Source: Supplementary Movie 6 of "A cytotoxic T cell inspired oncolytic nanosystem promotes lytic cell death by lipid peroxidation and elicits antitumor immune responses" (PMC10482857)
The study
The authors build "TIOs", particles of about 10 µm made from macrophages loaded with light-responsive nanoparticles and then frozen in liquid nitrogen. TIOs are meant to bind tumour cells through surface antigens. Under 980 nm near-infrared (NIR) light they are designed to produce reactive oxygen species and release RSL3, a GPX4 inhibitor, to oxidise lipids in the tumour cell membrane. The authors test this in cultured mouse tumour cells and in mice.

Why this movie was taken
It is the no-light condition for the EMT6 tumour cell line, paired with a movie of TIO-bound EMT6 cells under NIR. Here EMT6 cells with bound TIOs are kept in the dark (no NIR). Single greyscale panel that looks like transmitted light, with no fluorescent marker; black borders are empty. The frames do not label which objects are tumour cells and which are TIOs. A scale bar is drawn but its length is not readable; frame interval and duration are not stated.

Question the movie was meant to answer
What happens over time to the shape and appearance of EMT6 cells carrying TIOs when no NIR light is given?

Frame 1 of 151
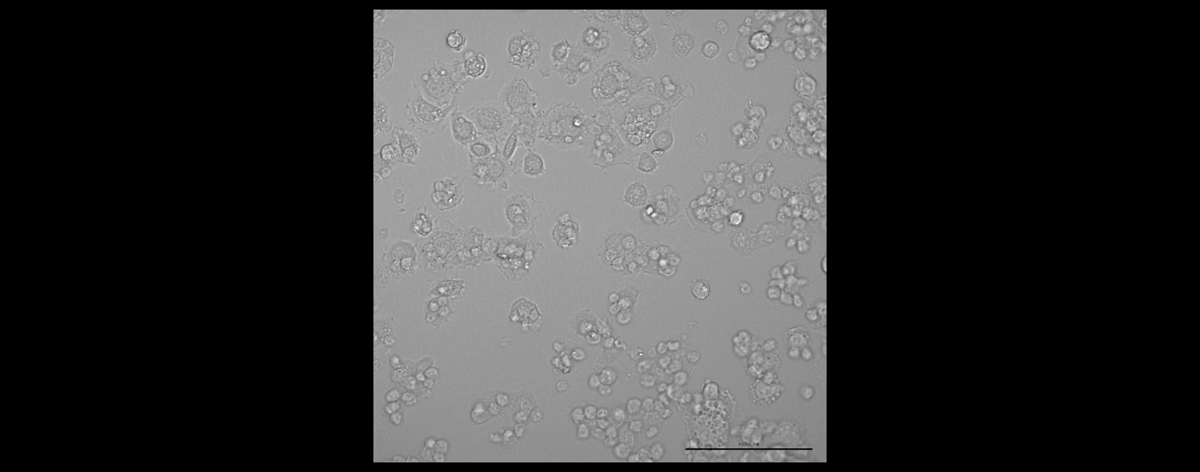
EMT6 mammary tumour cells share this dish with TIOs, dead macrophage shells whose preserved surface proteins should hold them against the tumour membrane. Liquid-nitrogen freezing should leave TIOs unable to crawl, engulf or divide, so active shape change would have to come from live tumour cells. EMT6 cells normally spread on the substrate using actin-rich edges and integrin adhesions, while GPX4 uses glutathione to reduce lipid peroxides in their membranes. Under NIR, TIOs should attack both sides of that balance, generating reactive oxygen and releasing RSL3 to block GPX4, which can lead to ferroptotic swelling and membrane rupture. Darkness tests whether binding alone, or drug leaking without light, harms the cells.

At the start, many larger cells are still attached: they are flattened, granular, and fringed with thin protrusions or ruffles, a few of them elongated. Smaller, fairly uniform round bodies sit on or beside them in grape-like clusters and are probably TIOs, though without a label some could be rounded cells or blebs. The population is not uniformly healthy-looking; some cells are rounded and refractile, and one large cell near the scale bar is packed with vacuole-like spots. These features predate any change in the movie, so they form the baseline, and one frame cannot show viability.

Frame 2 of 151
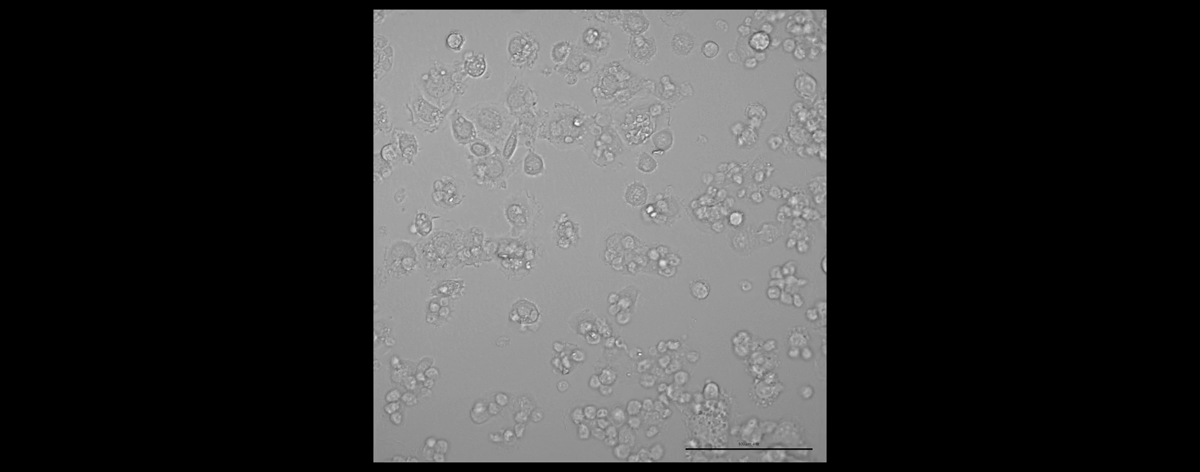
The attached cells are remodelling their edges while their bodies stay put, which is what live cells with a working actin cortex and ATP supply do in the dark. One small rounded cell at the left now has a thin spike on one side and a pale bulge on the other. The flattened cell above it has reshaped its ruffled margin. The cell carrying a cluster of round bodies nearby has a shorter fringe along its free edge, and a spiky cell among the clusters on the opposite side of the field has lost its upper projections. Gains and losses occur together, so this looks like protrusion turnover rather than general retraction.

The grape-like clusters barely shift, as expected if they are inert TIOs held in place, though one interval cannot prove that. No cell visibly swells or bursts. The single bulge could be a bleb, or a small body coming into view, and is not evidence of ferroptosis.

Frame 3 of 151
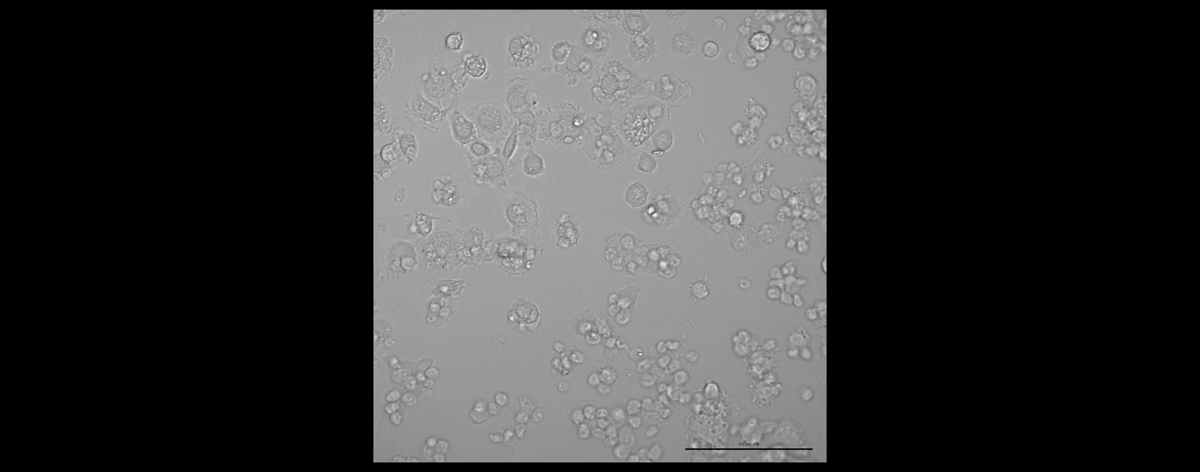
The EMT6 cells keep cycling their protrusions in the dark, and one reversal strengthens the turnover reading. The spiky cell among the right-hand clusters, which had lost its upper projections, has put out new irregular ones. The small rounded cell at the left now carries a longer, thinner process, probably a filopodium, while the pale bulge on its other side has not grown. That argues against progressive ballooning there. An isolated round cell near the middle right now bears distinct short spikes, and the broad veil beside a flattened cell left of centre has a more clearly folded edge; a small focus change could sharpen both.

Such quick local changes probably reflect actin assembling and disassembling beneath the membrane, which would require live, energy-supplied cells. The round bodies in clusters mostly hold their places and sizes, consistent with bound, inert TIOs. No cell visibly ruptures, so there is still no sign that binding alone is rapidly lethal, though slower drug leakage remains untested.

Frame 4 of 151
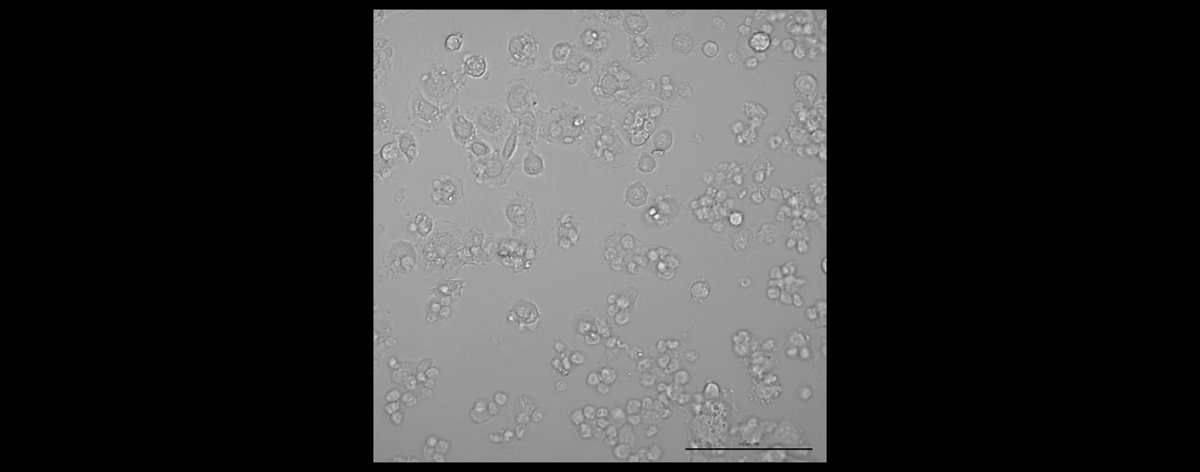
One vacuole-packed cell among the attached cells has rearranged its interior quickly. Its many small spots have given way to fewer, larger compartments, including a big oval one at its lower end, while its outline has hardly grown. Fusion of endosomes or macropinosomes could do this, as could fluid moving into a few vacuoles, although bodies shifting through focus might mimic it. Because the cell is not ballooning or rupturing, this is not the whole-cell swelling expected of ferroptosis. Whether it is stressed, and whether leaked RSL3 contributes, cannot be judged here.

Protrusions elsewhere continue to turn over. The small rounded cell at the left has lost its long process, the isolated round cell's spikes have shortened, and the folded veil left of centre has become a ragged fringe. A compact cell near the centre now shows smoother lobes where it was granular, perhaps blebs or attached TIOs. The large clusters barely move, so bound bodies remain a stable load while the live cells stay active.

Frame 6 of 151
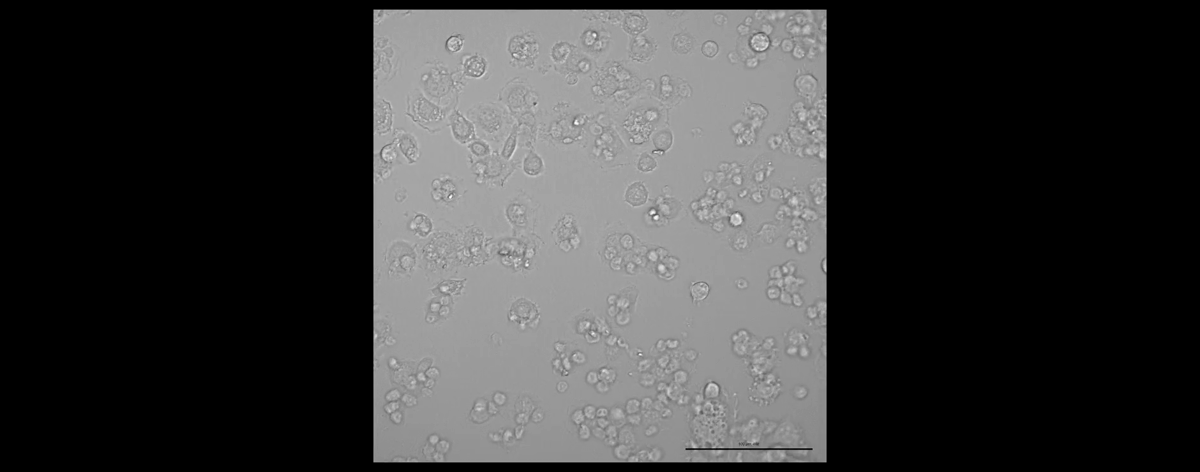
The vacuole-packed EMT6 cell has reversed its internal change: the large oval compartments broke up or shrank first into medium ones, and the cell is now filled with small, crowded granules. Its outline has not collapsed or burst. Compartments that enlarge and then disappear this quickly fit macropinosomes or endosomes that take in fluid, fuse and shrink again, although a shift in focal depth could contribute. This weakens the idea that the earlier large vacuoles marked progressive, stress-driven swelling.

Several attached cells are also spreading their margins. The flattened pair at the far left has pushed out a broad veil with a sharp, ruffled rim, and two neighbours show wider, thin skirts around their granular centres, probably actin-driven lamellipodia. The compact central cell is granular and fringed again, while a few smooth bodies remain at its lower end, so those are more likely attached TIOs than blebs. The clustered bodies still barely move, and no cell visibly ruptures in the dark.

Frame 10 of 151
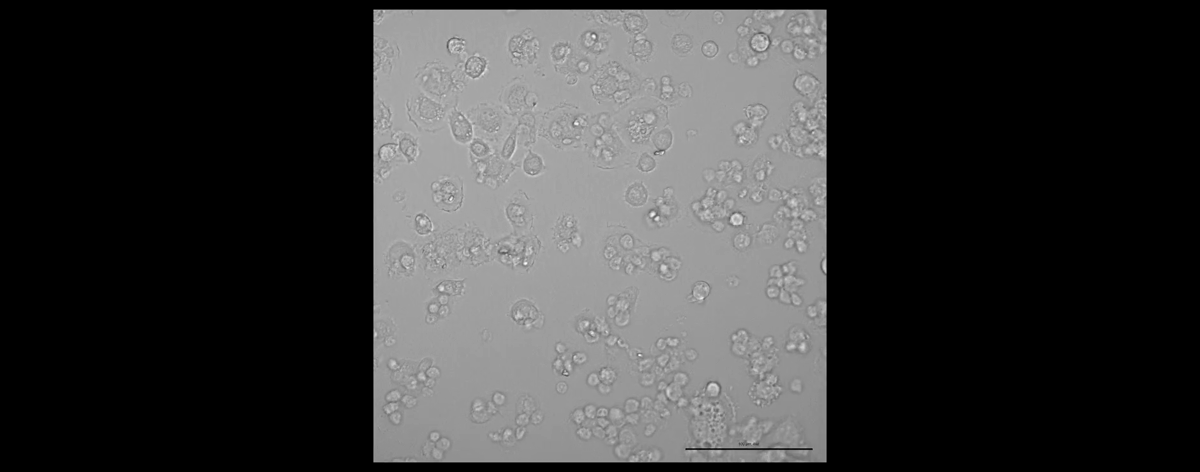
The EMT6 cells are extending and withdrawing different edges in the dark, so they still have the energy and the cortical control to reshape themselves. The cell carrying several round bodies at mid-left has gone from a compact, faintly fringed form to a broad lamella with a sharp rim, most of it appearing late in the interval. A granular cell in the upper centre now has a wide, scalloped skirt. Branched actin pushing the membrane outward probably drives both. Meanwhile, a cell below the right-hand clusters has drawn in its faint skirt and rounded up, and the isolated round cell has replaced short spikes with a one-sided flap.

The small rounded cell at the left has lost its pale bulge and become a smooth oval, which further weakens a ballooning interpretation there. The bound clusters hardly move, and the cell that spread under its load suggests that attached TIOs, if that is what these bodies are, do not block spreading. No cell visibly ruptures.

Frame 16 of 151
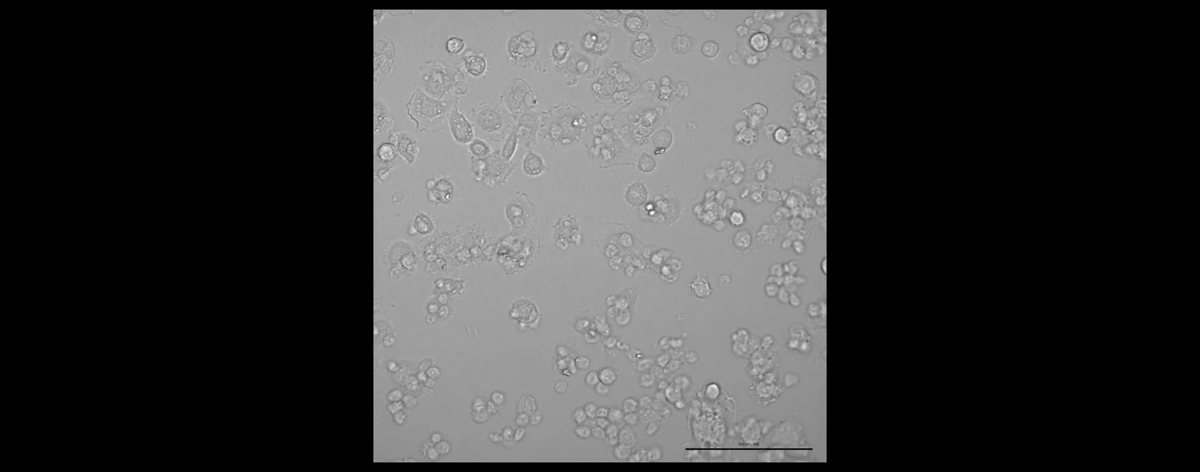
The EMT6 cells are still trading one protrusion for another. The mid-left cell that had spread a broad lamella under its round bodies pulled it back early in the interval and stayed compact, its bodies still attached. Actomyosin contraction or loss of adhesion could do this; with no rupture, it need not mean injury. Meanwhile, the cell beside two bright bodies near the middle right spread a wide, spiky skirt, and the isolated round cell withdrew its one-sided flap, became briefly smooth, then grew projections from the opposite side. That switch suggests the cortex can relocate its actin assembly.

The large cell near the scale bar keeps its dark, vacuole-like compartments, which become slightly fewer (about 25 to 20) while the largest grows. Vesicle fusion could do this, though focus may contribute, and the cell does not balloon. In the last frame a bright, dark-rimmed round body appears among the upper right-hand clusters, where a low granular patch had lain and just as a pale body there is displaced. It could be a floating cell that settled there, or a thin cell that suddenly rounded up. The bound clusters largely hold, and no visible rupture spreads through the population in the dark.

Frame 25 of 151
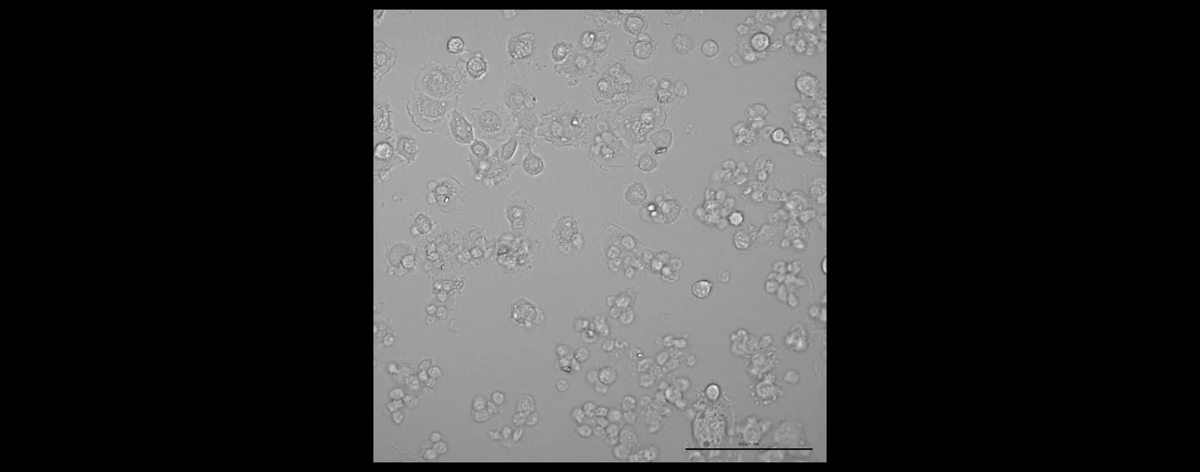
The EMT6 cells are still cycling between spreading and contraction in the dark, and the mid-left cell that had retracted now spreads a broad lamella again, late in the interval, with its round bodies attached. That second spreading shows its earlier retraction was reversible, which argues against injury. The cell beneath the central cluster also extends a sharp-rimmed sheet, while the cell beside two bright bodies pulls in its spiky skirt early and ends compact and rounded, the bodies still at its edge. Branched actin and actomyosin contraction probably drive these opposite movements.

The isolated round cell gathers its projections into one flap, withdraws it and stays nearly smooth, so it has not simply kept switching sides. A bright round cell or particle at the upper right gains an elongated appendage that becomes a small round bulge and persists. This could be a bleb or a neighbouring body making contact; one case is not evidence of ferroptosis. Most bound clusters hold, and no cell visibly ruptures.

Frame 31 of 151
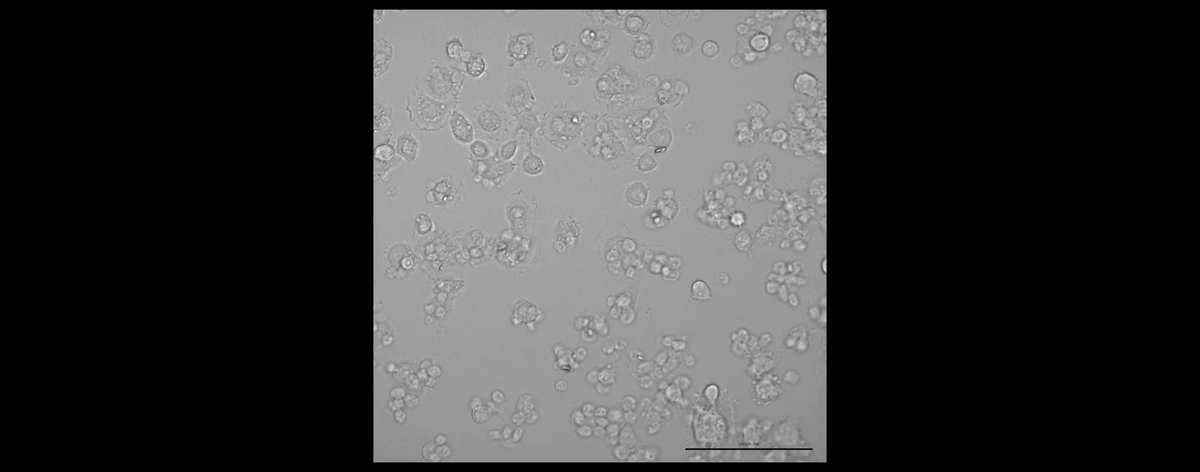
The EMT6 cells keep redirecting their motile edges in the dark, but the bright round body at the upper right seems to be failing. It keeps a dark rim and its round bulge until the last two frames, then dims while pale lobes appear around it, as though its membrane were giving way. In other cell lines, RSL3 causes rounding, a single swelling bleb and then membrane breakdown (PMC8167089), but apoptotic cells can also lyse. Without a label, neither the route nor a tumour identity is certain.

Beneath the central cluster, the sharp-rimmed sheet first recedes, then a broader arc spreads late, while the cluster hardly moves. The mid-left cell draws in most of its second lamella. The isolated round cell moves its pointed edge from one side to two small feet on the other, probably as its actin assembly relocates. At the upper left, a refractile round cell becomes lobed and granular and reaches its neighbour; this could be protrusion or blebbing.

Near the scale bar, the vacuole-packed cell has drawn its angular sheet into a thick-rimmed oval, without ballooning, and the bright body above it is pulled into a teardrop, suggesting an adhesive tether. The two bright bodies lie closer to their compact cell and look dimmer, so they may have been pulled in or lost focus.

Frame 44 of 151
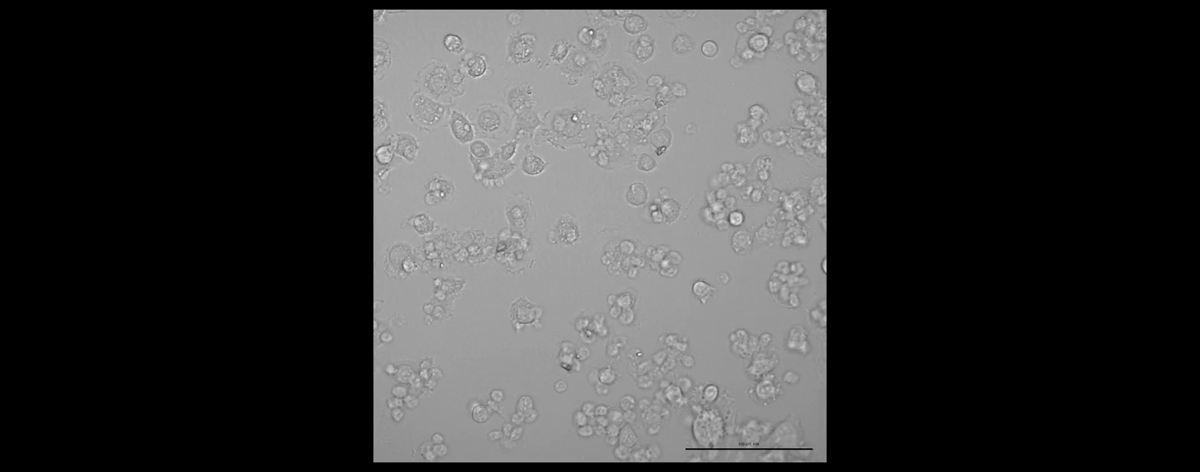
The EMT6 cells stay motile in the dark while the failing upper-right body completes its collapse. Within the first few frames its bright core fades to a pale ring with no dark rim or bulge, and it then lies almost as still as the bound bodies. Lasting loss of refractility and movement fits a leaky membrane and lysis. This is one case in a still-active population and does not show TIO toxicity, but dark conditions do not exclude death.

Elsewhere, several changes prove reversible. The isolated round cell draws its two feet into one side, stretches into a short tail, rounds up almost smooth, then pushes out a new ragged edge. Repeated loss and choice of a front suggests its actin cortex can re-polarise but its adhesions do not hold long enough for sustained migration. The cell beneath the central cluster withdraws its arc, briefly spreads it again late, and largely loses it.

At the upper left, the lobed cell loses contact with its neighbour and ends round and smoother, so that lobing was not progressive ballooning. The teardrop body shortens into an oval above the vacuole-packed cell, probably because its tether slackened or was drawn in. The two bright bodies brighten again before dimming, so their earlier dimming did not mean lasting uptake.

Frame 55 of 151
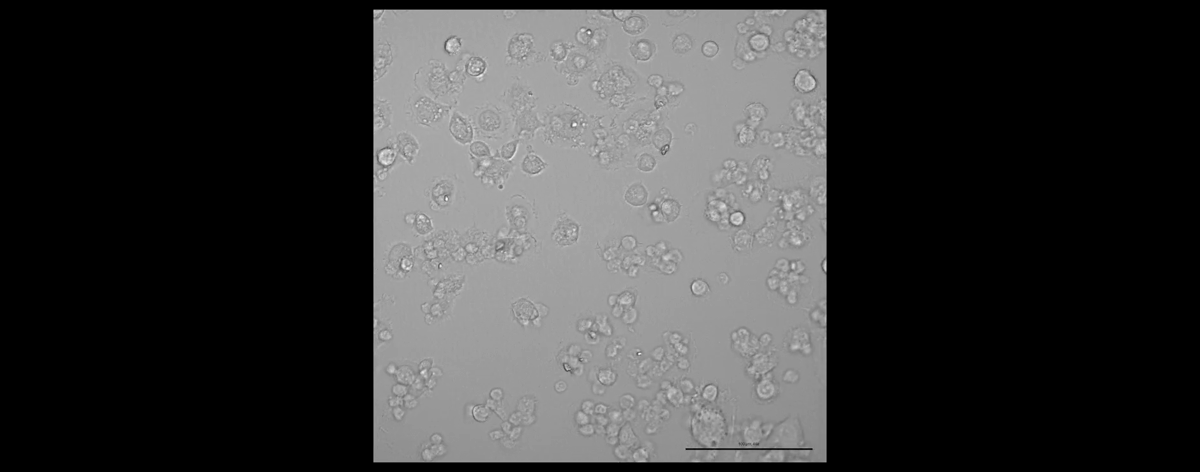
The EMT6 cells are still redirecting their protrusions in the dark, and the isolated round cell now shows one front travelling around its edge. Its ragged edge narrows to a point, which swings underneath to the opposite side, stretches into a short tail, then disappears, leaving a smooth round cell. A patch of cortical actin assembly shifting sideways without firm adhesion could produce this, and would explain why the cell hardly travels.

Beneath the central cluster, the cell repeatedly raises and loses a thin arc, while a cell below it spreads a faint, spiky skirt around its attached bodies late on. At the upper right, a fringed cell rounds up into a smooth, bright sphere. It may be loosening its adhesions or entering mitosis; injury cannot be excluded, but its membrane shows no visible rupture. The grape-like clusters mostly hold, so bound TIOs still do not appear to halt motility.

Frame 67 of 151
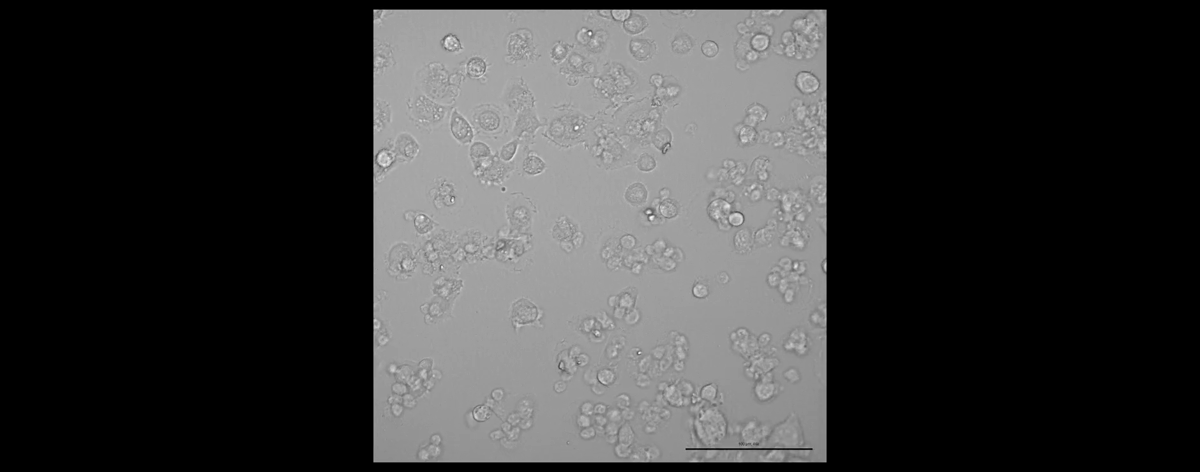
The EMT6 cells remain motile in the dark, and the granular cell near the centre changes how it carries its load. Bright bodies first lie over or within it, then two or three smooth round bodies appear at its lower edge as its outline becomes angular, and they stay there. Similar bodies sat at that end earlier, so they are probably attached TIOs uncovered or pushed aside as the cortex moves; blebs are less likely but not excluded.

The large cell below the upper-left group widens into a sheet with its nucleus easier to see, and its right-hand neighbour also spreads. The isolated round cell again puts out and withdraws small feet without travelling. A lumpy cell in the right-hand clusters, already arched along one side at the start, gradually becomes a larger-looking, smooth-edged sphere, while the bright round body beside it loses its small spikes and turns smooth. Because the change is gradual, it looks more like rounding or slow swelling than a burst, but focus may contribute. The smooth sphere at the upper right neither divides nor ruptures, so mitosis there remains unsupported.

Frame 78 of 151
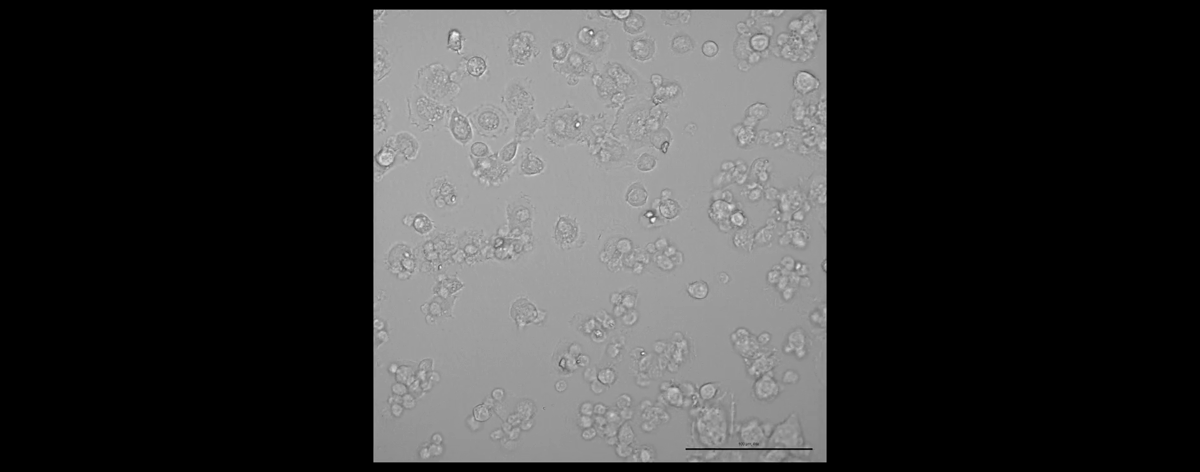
The EMT6 cells are still remodelling in the dark, and a cell suspected of mitosis or injury now looks motile. The smooth sphere at the upper right becomes angular and puts out a pointed edge by mid-interval, without dividing or bursting, so its rounding was probably a reversible loosening of adhesion. The isolated round cell swings its spiky front from top to side, withdraws it, then becomes broader and less refractile with a point on the opposite side, probably flattening slightly as its cortex repolarises.

The granular central cell loses the smooth bodies at its lower edge and ends oval with a spiky fringe. Its own membrane may have covered attached TIOs again, but this reversal makes my earlier preference for TIOs over lobes or blebs less secure. The enlarged sphere in the right-hand clusters keeps its size, so it shows no progressive swelling; the bright body beside it dims late, which could be engulfment or focus. Most clusters hold, and no rupture is visible.

